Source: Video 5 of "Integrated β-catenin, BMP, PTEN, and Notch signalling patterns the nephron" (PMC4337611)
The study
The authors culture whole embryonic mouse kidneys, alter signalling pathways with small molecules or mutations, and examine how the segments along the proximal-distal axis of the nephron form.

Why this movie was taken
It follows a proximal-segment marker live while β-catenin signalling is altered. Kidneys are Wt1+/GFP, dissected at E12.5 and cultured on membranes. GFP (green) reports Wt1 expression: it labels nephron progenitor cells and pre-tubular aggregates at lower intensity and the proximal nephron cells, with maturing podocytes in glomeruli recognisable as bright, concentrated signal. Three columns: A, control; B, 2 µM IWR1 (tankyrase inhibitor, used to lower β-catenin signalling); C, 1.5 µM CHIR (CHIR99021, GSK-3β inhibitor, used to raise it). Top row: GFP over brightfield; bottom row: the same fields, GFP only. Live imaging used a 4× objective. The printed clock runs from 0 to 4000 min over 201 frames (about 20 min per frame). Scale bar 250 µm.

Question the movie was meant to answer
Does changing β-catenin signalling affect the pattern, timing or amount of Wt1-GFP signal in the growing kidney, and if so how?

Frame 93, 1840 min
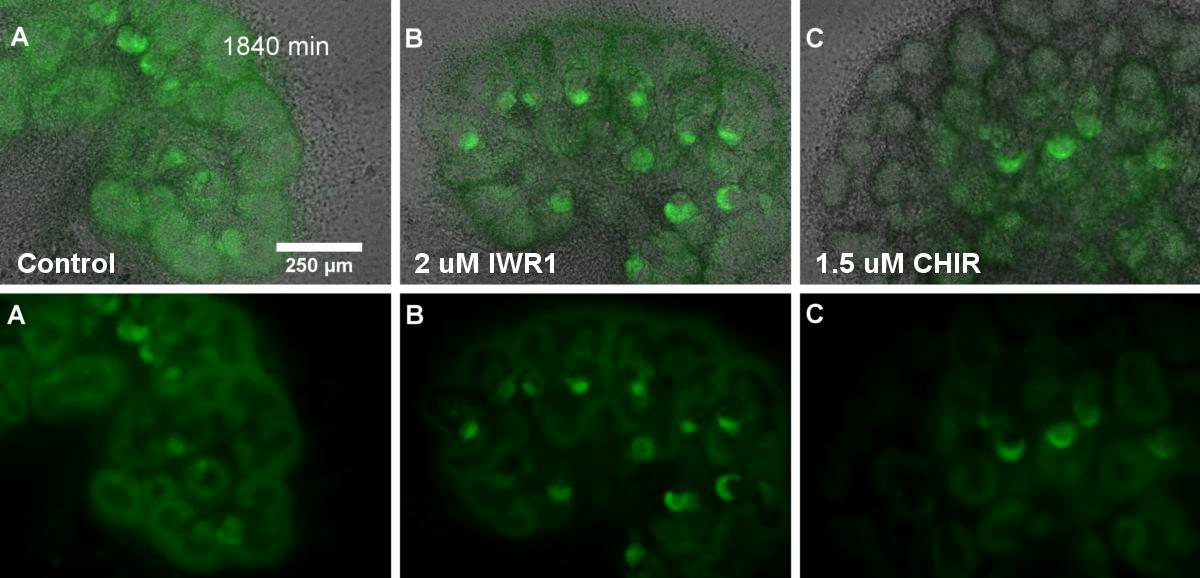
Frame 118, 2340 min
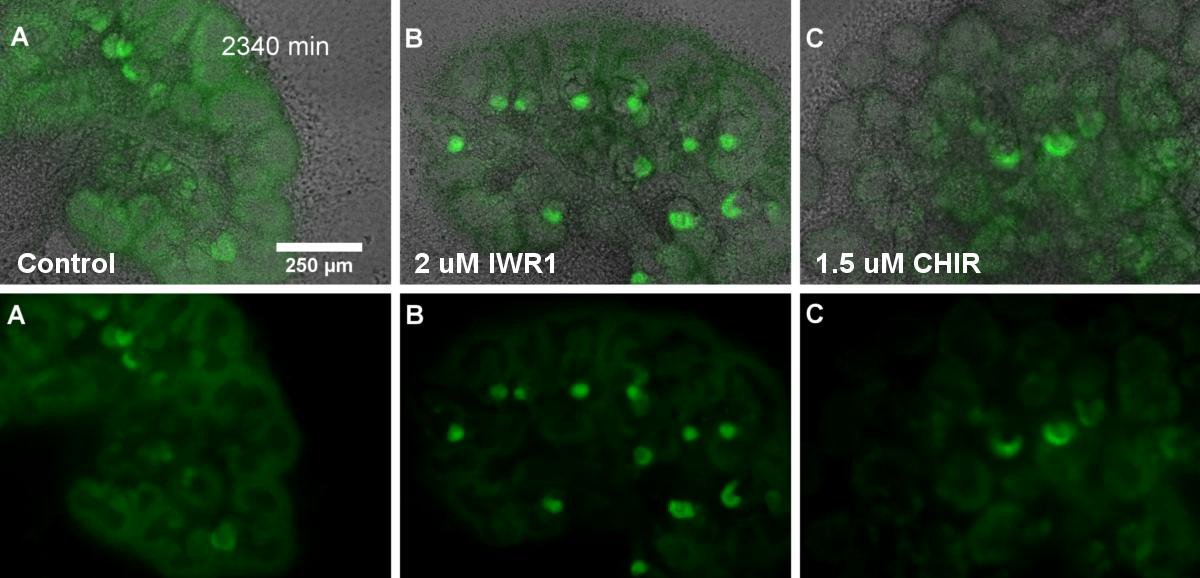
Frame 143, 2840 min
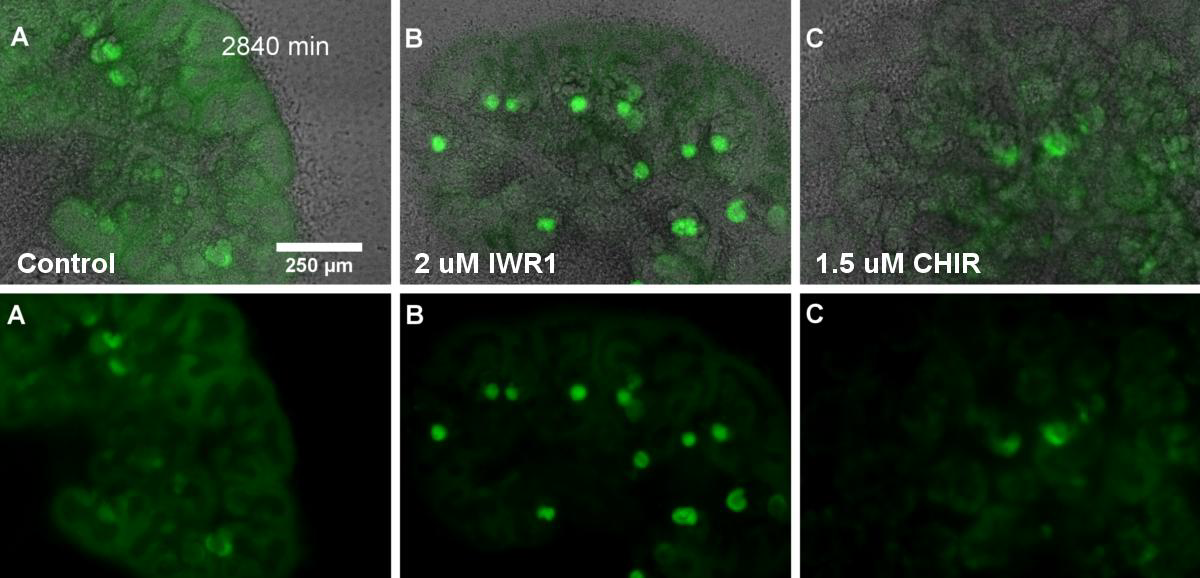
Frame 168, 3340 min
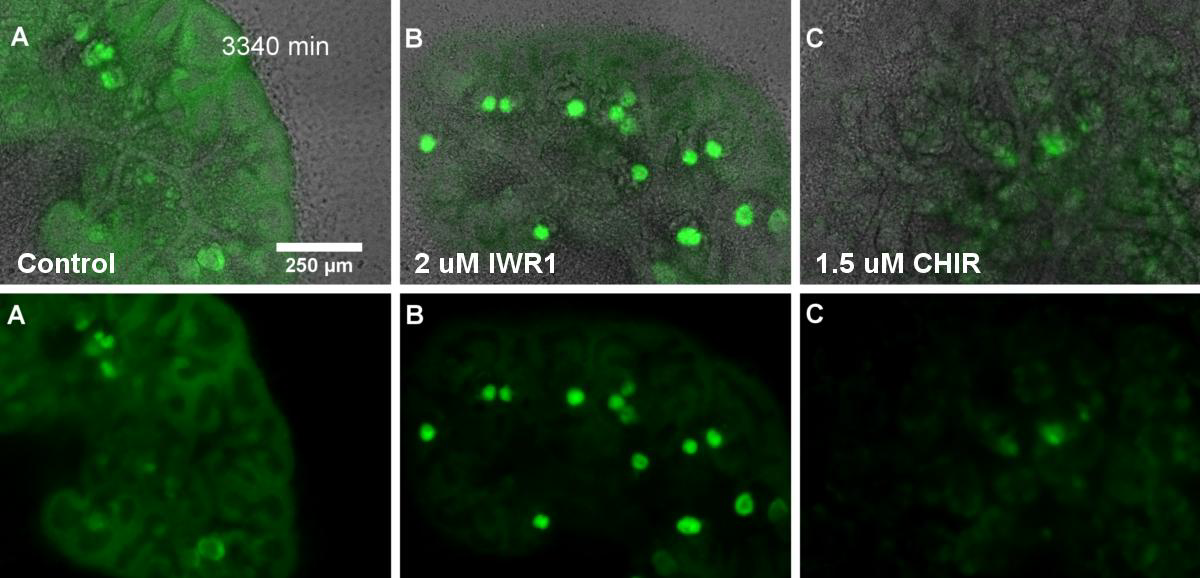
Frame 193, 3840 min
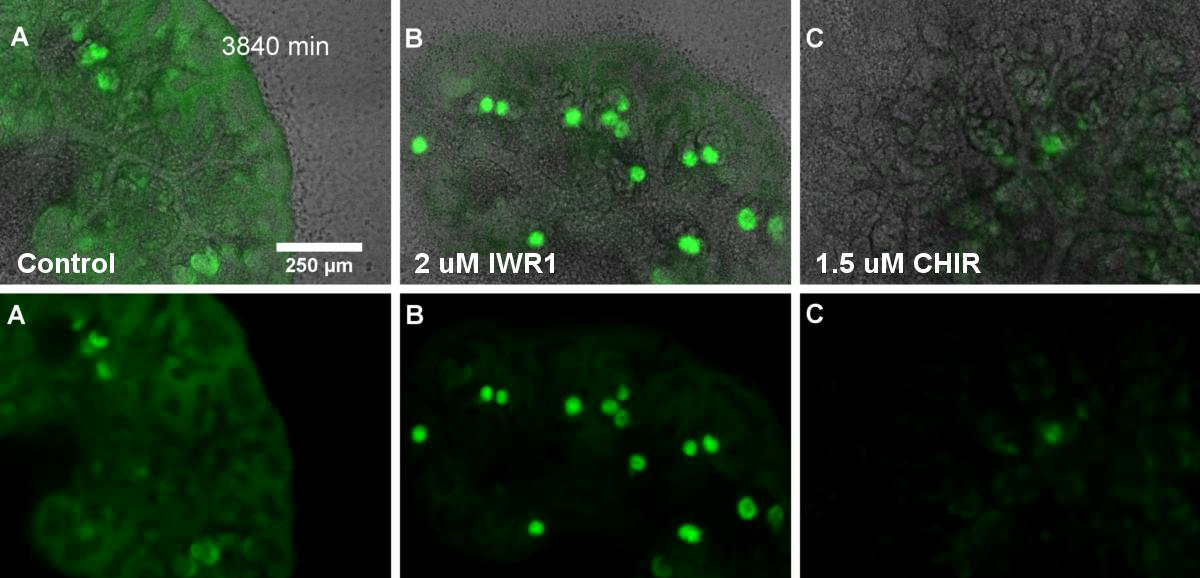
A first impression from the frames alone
Neighbouring nephrons under the same CHIR dose take opposite fates after a long shared plateau. Seen: both main domains hold crescent form for well over 1000 min. The middle one then fills into a dense focus by about 2840 min and lasts to 4000 min, while its neighbour loses its outline from about 2700 min and is nearly gone by 3840 min. Established: proximal fate is thought to need low β-catenin activity, and GFP is long-lived, so the real split may come earlier than the visible one. Inference: there may be a commitment point after which podocyte precursors tolerate raised β-catenin, or a local difference in contact, drug exposure or survival. A uniform drug effect on fate would not predict this split between neighbours.

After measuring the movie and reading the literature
One of five drug-treated nephron domains persists
In one mouse kidney given a drug that raises β-catenin signalling, one of five followed Wt1-marked nephron domains compacts and keeps its signal while four fade, but the survivor was already the largest and its neighbour drifted away from it gradually rather than after a shared plateau; the cause is untested.

The tests a commitment claim needs, namely stage markers, a β-catenin reporter, cell-death staining, z-stacks and a second Wt1-GFP CHIR kidney, do not exist for these domains. The cause is therefore untested. The other opened movies carry other reporters.

Podocytes form at the proximal end of the nephron, where β-catenin activity is lowest, and CHIR raises it. The first reader saw two neighbouring Wt1-GFP crescents end differently after a long shared plateau.

The different endings are real. The left domain falls from 27.7 around frame 93 to 8.8, while the middle one goes from 34.2 to 33.0 and compacts from about 1740 to 1070 µm². Shared brightness steps do not explain it, since the left-to-middle ratio is stable across two of them. Sharpness measures disfavour simple defocus, though rotation or a depth shift remains possible.

The shared plateau is misleading. The ratio falls from 1.09 near frame 50 to 0.92 near 93, 0.67 near 145 and 0.28 at the end, in all nine background variants, and only accelerates late. Of five CHIR domains followed, one holds (1.07) and four fade to 0.28-0.53. The same measure finds 11 of 12 IWR1 domains and both control domains rising, the twelfth being unreliable at the panel edge. 'Opposite fates' is better put as 'most fade, one persists', in one kidney.

What marked the survivor? It was the largest, and outcome ranks with early area in all five CHIR domains but not in eleven IWR1 domains. This is weak: five measures were tried, two areas are nearly equal, and there is no replicate. Closure into a cup, which the pictures suggest, failed as a predictor: neither solidity nor aspect was significant and the roundest domain faded. The left domain was about as bright as the middle one around frame 93, so brightness does not explain it.

The best explanation is existing differences between domains under strong but incomplete suppression (about 50%). Cell loss and depth are the main rivals; a discrete commitment point (about 8%) is neither shown nor needed.

The source paper carries the outcome. Figure 2A shows these crescents at 2000 min and one focus at 4000 min, Figure 2C counts about two glomeruli against ten, and the text says a small number of cells consistently stayed Wt1- or Podxl-positive. Figure 4C and its supplement show a reduced proximal domain, graded by dose. The nearest other paper opened finds no glomeruli when β-catenin is stabilised. What remains new is the gradual single-domain time course and a tentative size link.

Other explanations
1. Loss of L's cells by death, shedding or crowding as the kidney remodels (about 20%). FOR: late acceleration and collapse to a streak. AGAINST: the paper's TUNEL/Annexin V figure is presented as patterning changes regardless of apoptosis, but it does not show this domain or time, so it does not settle it.
2. Depth or rotation: L turns edge-on or leaves the plane at 4x widefield (about 15%). FOR: aspect rises to 3.0; no z-stack. AGAINST: edges stay sharp and brightfield contrast is stable.
3. A discrete commitment point after which podocyte precursors tolerate raised β-catenin (about 8%). FOR: M compacts as IWR1 domains do. AGAINST: no discrete split; closure does not predict survival; M's signal is only held at 1.07; CHIR removal at 48 h restores proximal structures, so suppressed nephrons were not yet irreversibly diverted.
4. Display scaling, exposure or bleaching (below 2%): shared changes cannot alter L/M, and it is stable across two steps.
Local drug access cannot be separated and takes the remaining few per cent.

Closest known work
Nearest: PMC4337611 (source; opened): same experiment; a small Wt1/Podxl-positive minority persists under CHIR. Differs: stills and end-point counts, no single-domain traces. Left as new: the gradual L/M divergence and the tentative size ranking, in one kidney.
PMC6828815 (opened, passages): stabilised β-catenin in nascent nephrons (Wnt4GFPcre); no glomeruli form, Jag1 spreads into the proximal segment, though S-shaped bodies start relatively normally. Same: raised β-catenin blocks proximal maturation. Differs: genetic, fixed, no neighbour comparison.
PMC7924951 (not opened, abstract only): CHIR dose changes nephron-progenitor behaviour; progenitors, not podocyte precursors.
Four searches returned no live record of neighbouring Wt1 domains diverging; limited search, not proof of absence.

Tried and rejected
Sudden split near 2700 min: rejected, L/M falls long before. Matched neighbours: rejected, areas differ early. Closure as predictor of survival: not supported (solidity p 0.19, aspect p 0.28; a round domain faded). Brightness as predictor: not supported (peak rho 0.3). Display or exposure steps: rejected. Repeated frames: none. Saturation of M: rejected at sampled frames. Simple defocus: disfavoured, not excluded. M and upper-right traces before frame 44 share one tracker and were not used to separate them. Replication in movies 3, 4, 6, 8: wrong reporters.

